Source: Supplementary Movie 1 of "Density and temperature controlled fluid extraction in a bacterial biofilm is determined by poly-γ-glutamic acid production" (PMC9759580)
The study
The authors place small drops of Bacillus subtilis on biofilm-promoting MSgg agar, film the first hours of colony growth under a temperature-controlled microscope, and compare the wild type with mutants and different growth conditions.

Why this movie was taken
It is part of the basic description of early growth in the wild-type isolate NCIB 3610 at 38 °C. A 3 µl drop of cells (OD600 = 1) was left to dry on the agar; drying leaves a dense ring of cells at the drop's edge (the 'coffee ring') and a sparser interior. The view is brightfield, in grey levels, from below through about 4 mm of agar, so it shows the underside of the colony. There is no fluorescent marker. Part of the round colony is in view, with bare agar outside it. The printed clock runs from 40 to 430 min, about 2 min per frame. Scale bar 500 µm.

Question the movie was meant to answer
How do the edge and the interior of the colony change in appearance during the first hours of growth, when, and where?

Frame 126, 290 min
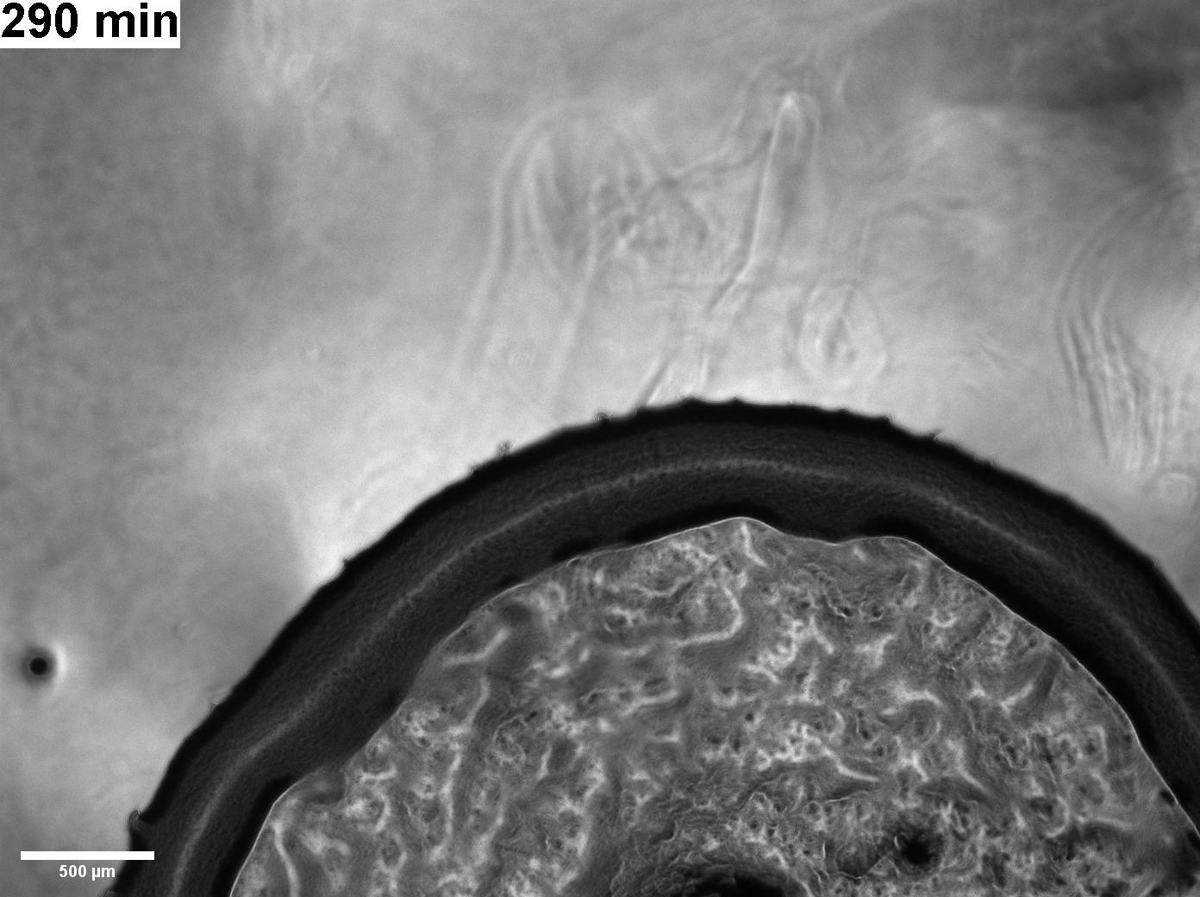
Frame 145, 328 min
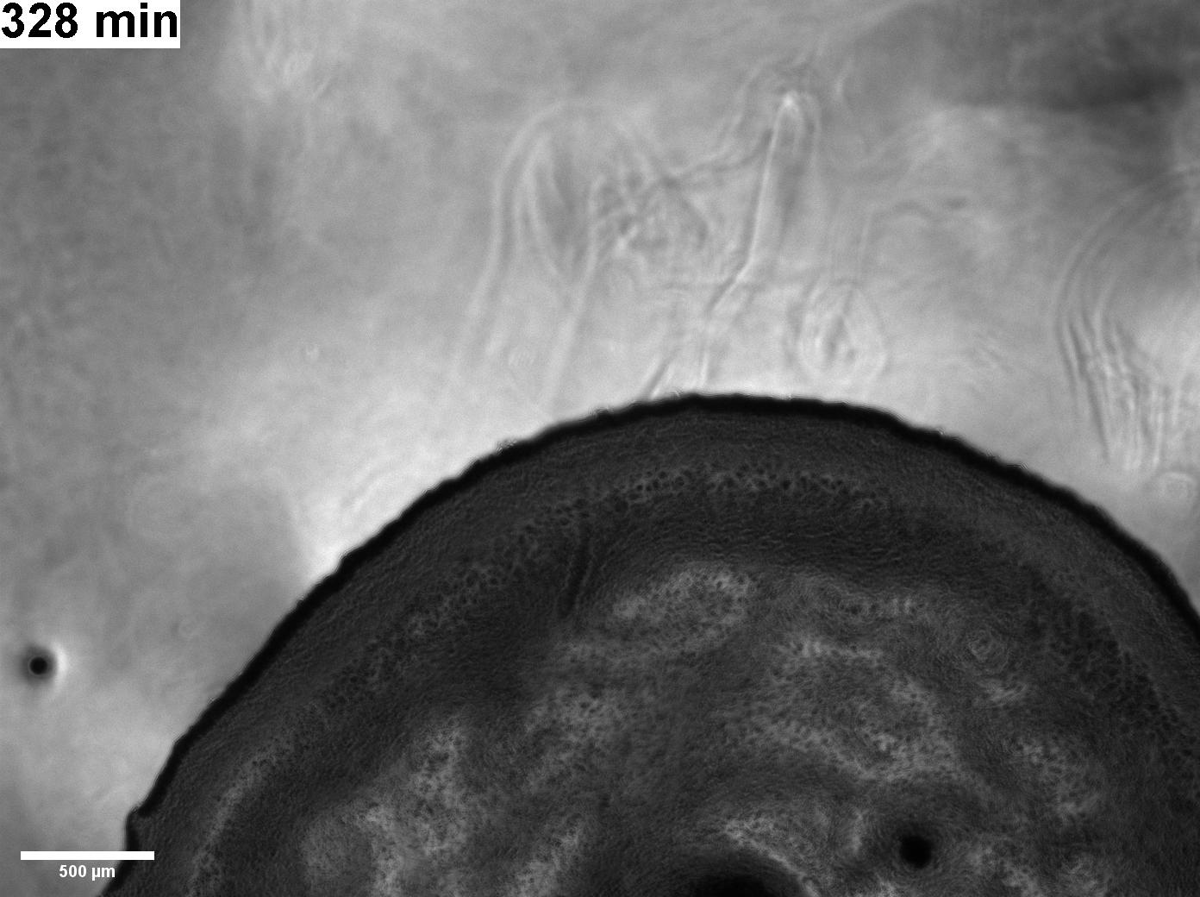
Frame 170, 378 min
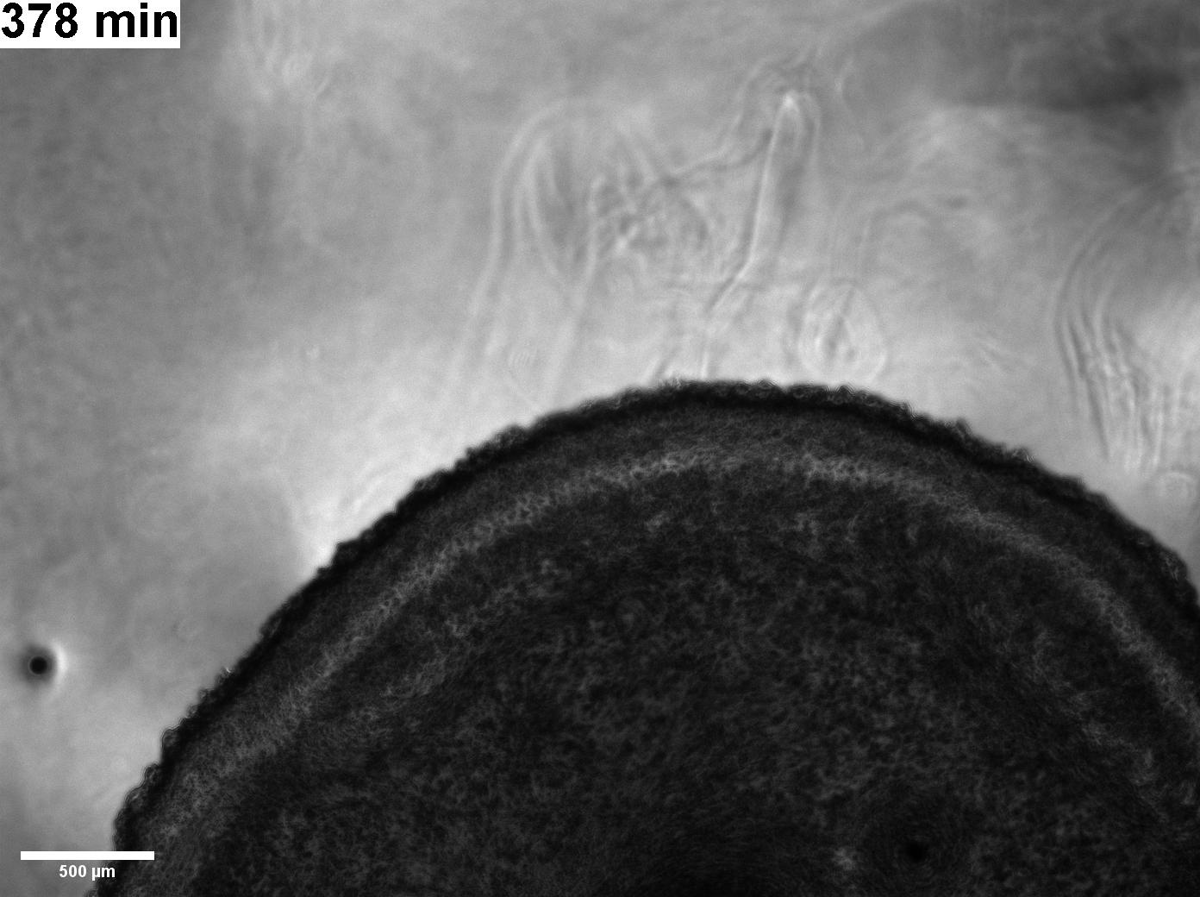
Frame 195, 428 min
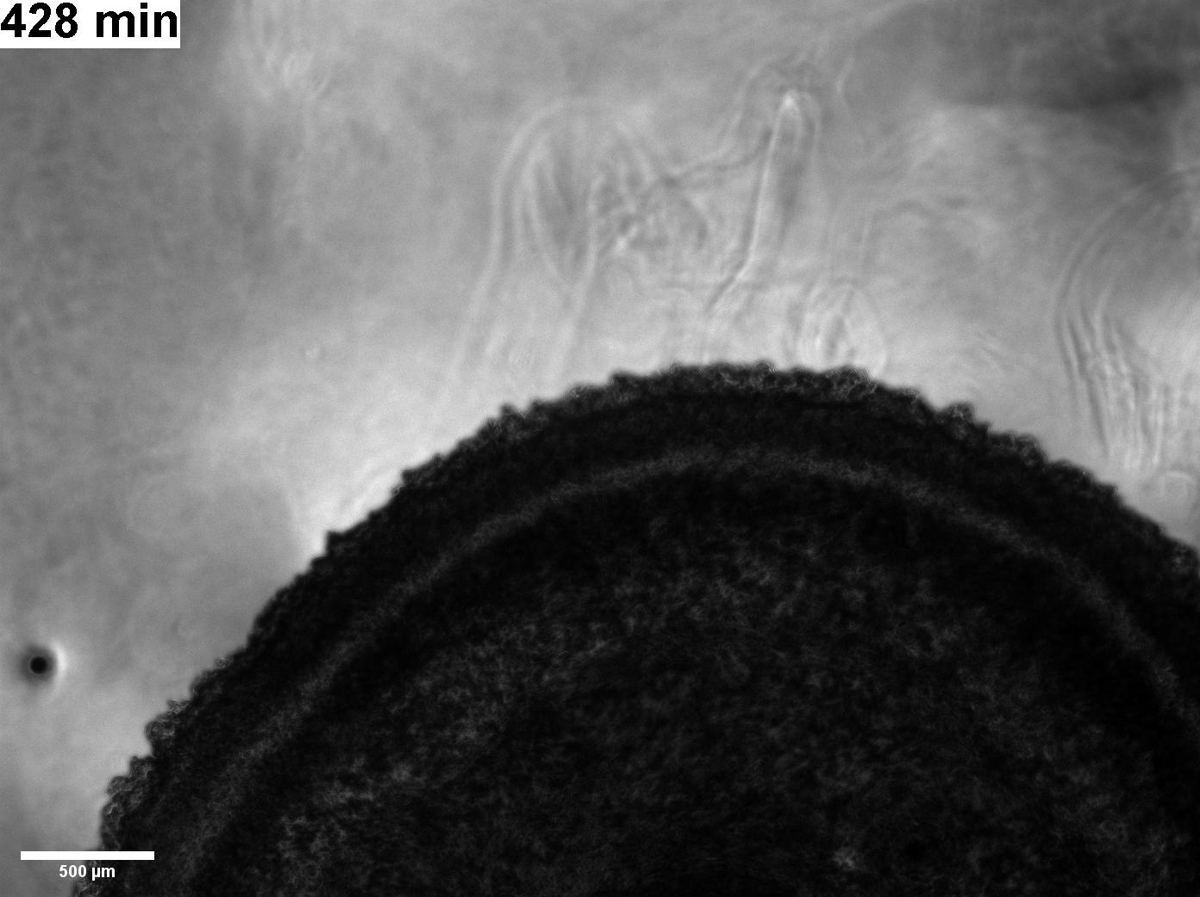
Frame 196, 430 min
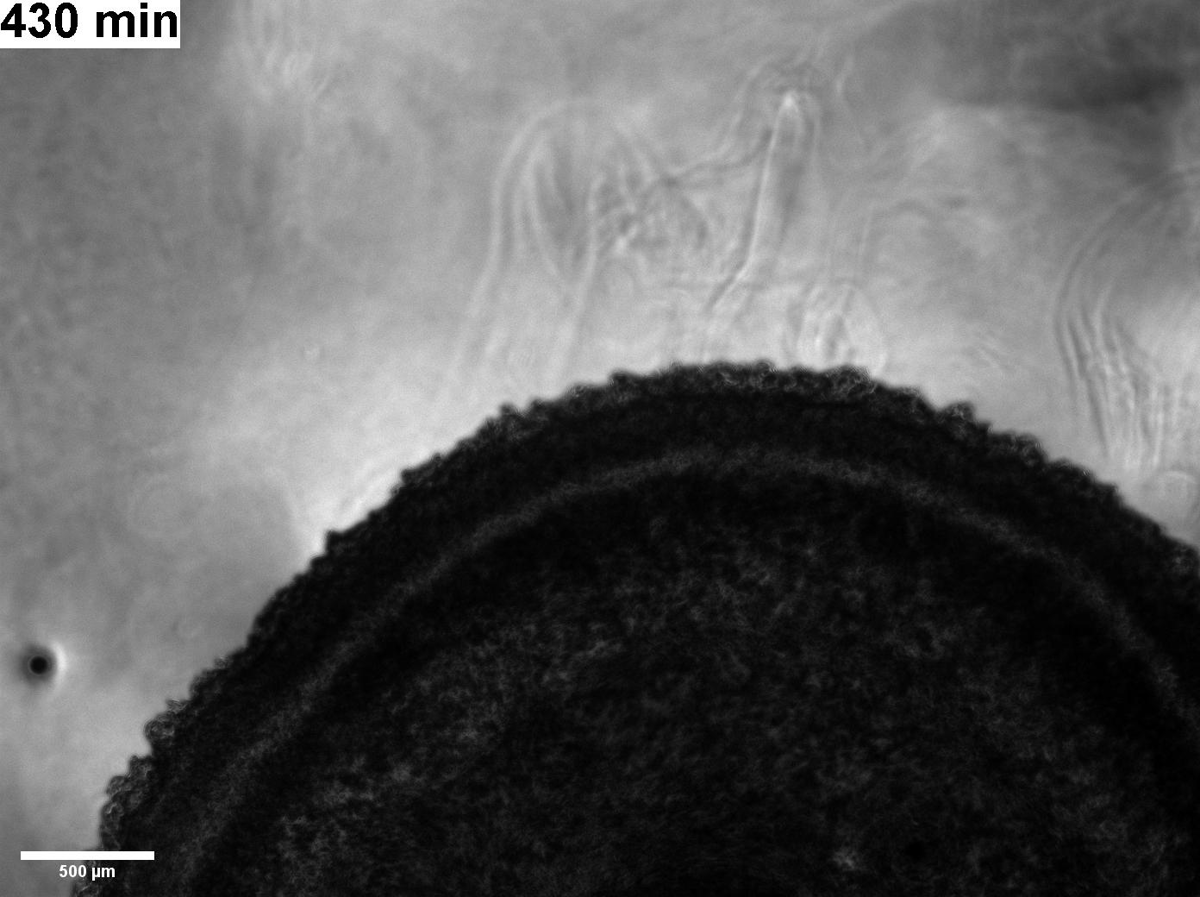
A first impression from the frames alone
The outer limit of the pit belt becomes the inner limit of the late pale band, a positional memory unrelated to the coffee ring. Seen in frames: a row of dark pits forms along the rim's midline from about 284-290 min and widens inward. Its outer boundary at about 340 min lies close to where the pale band ends on its inner side at 352-362 min. At 374-384 min the pale band has a honeycomb look, with dark dots in a pale net, much like the pit row. The final pale line then holds its place until 430 min, close to the crest position of about 274-290 min. The band is therefore probably not new: the crest of the fluid stage seems to leave a lasting line. Inference: cells or matrix may collect at the highest or slowest part of the fluid ridge (a stagnation line between its two flanks) and fix a zone boundary that outlives the fluid. The notes treat the pits and the pale band as separate and unexplained.

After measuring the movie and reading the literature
Late pale ring borders an earlier pit belt
In one young wild-type Bacillus subtilis colony, the pale ring seen near the rim late in the movie begins where a belt of dark pits ended and close to the crest of an earlier fluid ridge, but its outline still follows the original ring of dried cells and its cause is untested.

What is missing comes first. There is one wild-type colony, no height profile and no cell-state reporter. The clear mutant example cannot tell the two main reference lines apart, and my test for a quiet crest gave mixed results.

When this colony draws water from the agar, its rim becomes a liquid ridge that spreads inward. Its bright midline starts on the coffee ring (556 against 555 px at 218 min) and moves inward to 531 px at 288 min and 525-526 px at 308-318 min. Dark pits appear near it and spread inward, with a sharp outer limit. From 354 to 428 min a pale band has its inner limit at 523-524 px. In this 1 of 1 wild-type colony that limit lies on average 6 µm inside the pit limit (sd 18 µm, range -49 to +30), and the two vary together around the arc (r 0.67; shifted maximum 0.44). An earlier pit measure gave no angular match. So the reader's positional claim holds, mainly as an average radius.

It needs narrowing. The band's inner limit, not its peak, matches the last crest position; the peak lies 41 µm further out. The peak is a pit-poor strip. Its sudden brightening at 358-360 min coincides with an apparent gap of about two frames, though the band began earlier. The band's outline follows the coffee ring as closely as the crest, so 'unrelated to the coffee ring' is wrong.

Among four mutant colonies, a lasting midline band appears in one, tasA, where crest and coffee ring coincide. bslA has a faint, fading one near its displaced crest, at a contrast too low to count; sinR and epsA-O have none. The one-sided pit belt was not found in tasA or bslA, where very dark pixels defeat the detector.

The proposed cause, a stagnation line that collects cells or matrix, is untested. Texture correlation is higher at the crest than on its flanks in 3 of 3 colonies with a ridge, but relative brightness change has no minimum there in wild type. An optical midline of a curved rim is a serious rival.

The paper shows the band unlabelled in Movie 6 and, for tasA, in Supplementary Fig. 8. Its text and the figures opened do not describe it. The nearest papers opened report paired motile rings and early colony growth, not this match. This is a modest lead: a real alignment in one colony. A second wild-type movie with height profiles would decide it.

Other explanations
(a) Optical or geometric midline, about 30%: the crest lies at the middle of the ridge (within 0-9 µm at 278-298 min), as light through the flat top of a curved rim would; the late line may be the thin or flat middle of the set rim. Against: the outer edge advances but the line holds; not decisive without heights.
(b) Coffee-ring imprint, about 12%: in tasA the band is on the ring, and outlines follow the ring better than the crest (tasA r 0.77-0.88 against 0.49-0.62 at 378-458 min; bslA 0.69-0.83 against 0.25-0.50 at 378-428 min). Against: in wild type the band is 71 µm inside the ring.
(c) Motility-arrest boundary: compatible with the main reading. Movie 6 shades the rim as 'Motility Arrest Front' from about 364 min with the band inside. Frame-difference texture recovers in both flanks by about 350-360 min; 2 min sampling cannot show swimming.
(d) Splice or refocus only, about 3%: explains the step at 358-360 min, not the band, which began earlier with unchanged background sharpness.
Remainder: unknown.

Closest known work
PMC9759580 (source, opened): same colony and stages, band visible but not described; does not link crest, pit limit and band.
PMC6470179 (opened, passages): two adjacent motile rings at colony edges, also in B. subtilis; differs in width (tens of µm or less), age and medium, and has no lasting zone boundary.
PMC9486643 (opened, passages): early NCIB 3610 and matrix-mutant colonies by confocal, cells confined in the coffee ring then expanding; the passages read have no fluid ridge or pale ring.
PMC13524836 (opened, passages): γ-PGA swelling ejects motile cells from biofilms; no ridge or ring.
Left as new: only the positional match of pit limit and band inner limit, near the former crest, in one colony.

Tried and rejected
Drift, duplicated frames and focus change: rejected, apart from an apparent two-frame gap at 358-360 min. LoG pit detector and 90th-percentile pit limit (no angular match): judged contaminated, replaced by a step fit, a choice made after seeing the data. First coffee-ring reference took the outer edge, first tasA and bslA ring searches took wrong lines; redone. Pit belt in tasA and bslA: not shown. Quiet line by relative brightness change: not shown in wild type. Rejected: 'unrelated to the coffee ring'; 'the pit row becomes the band peak'.

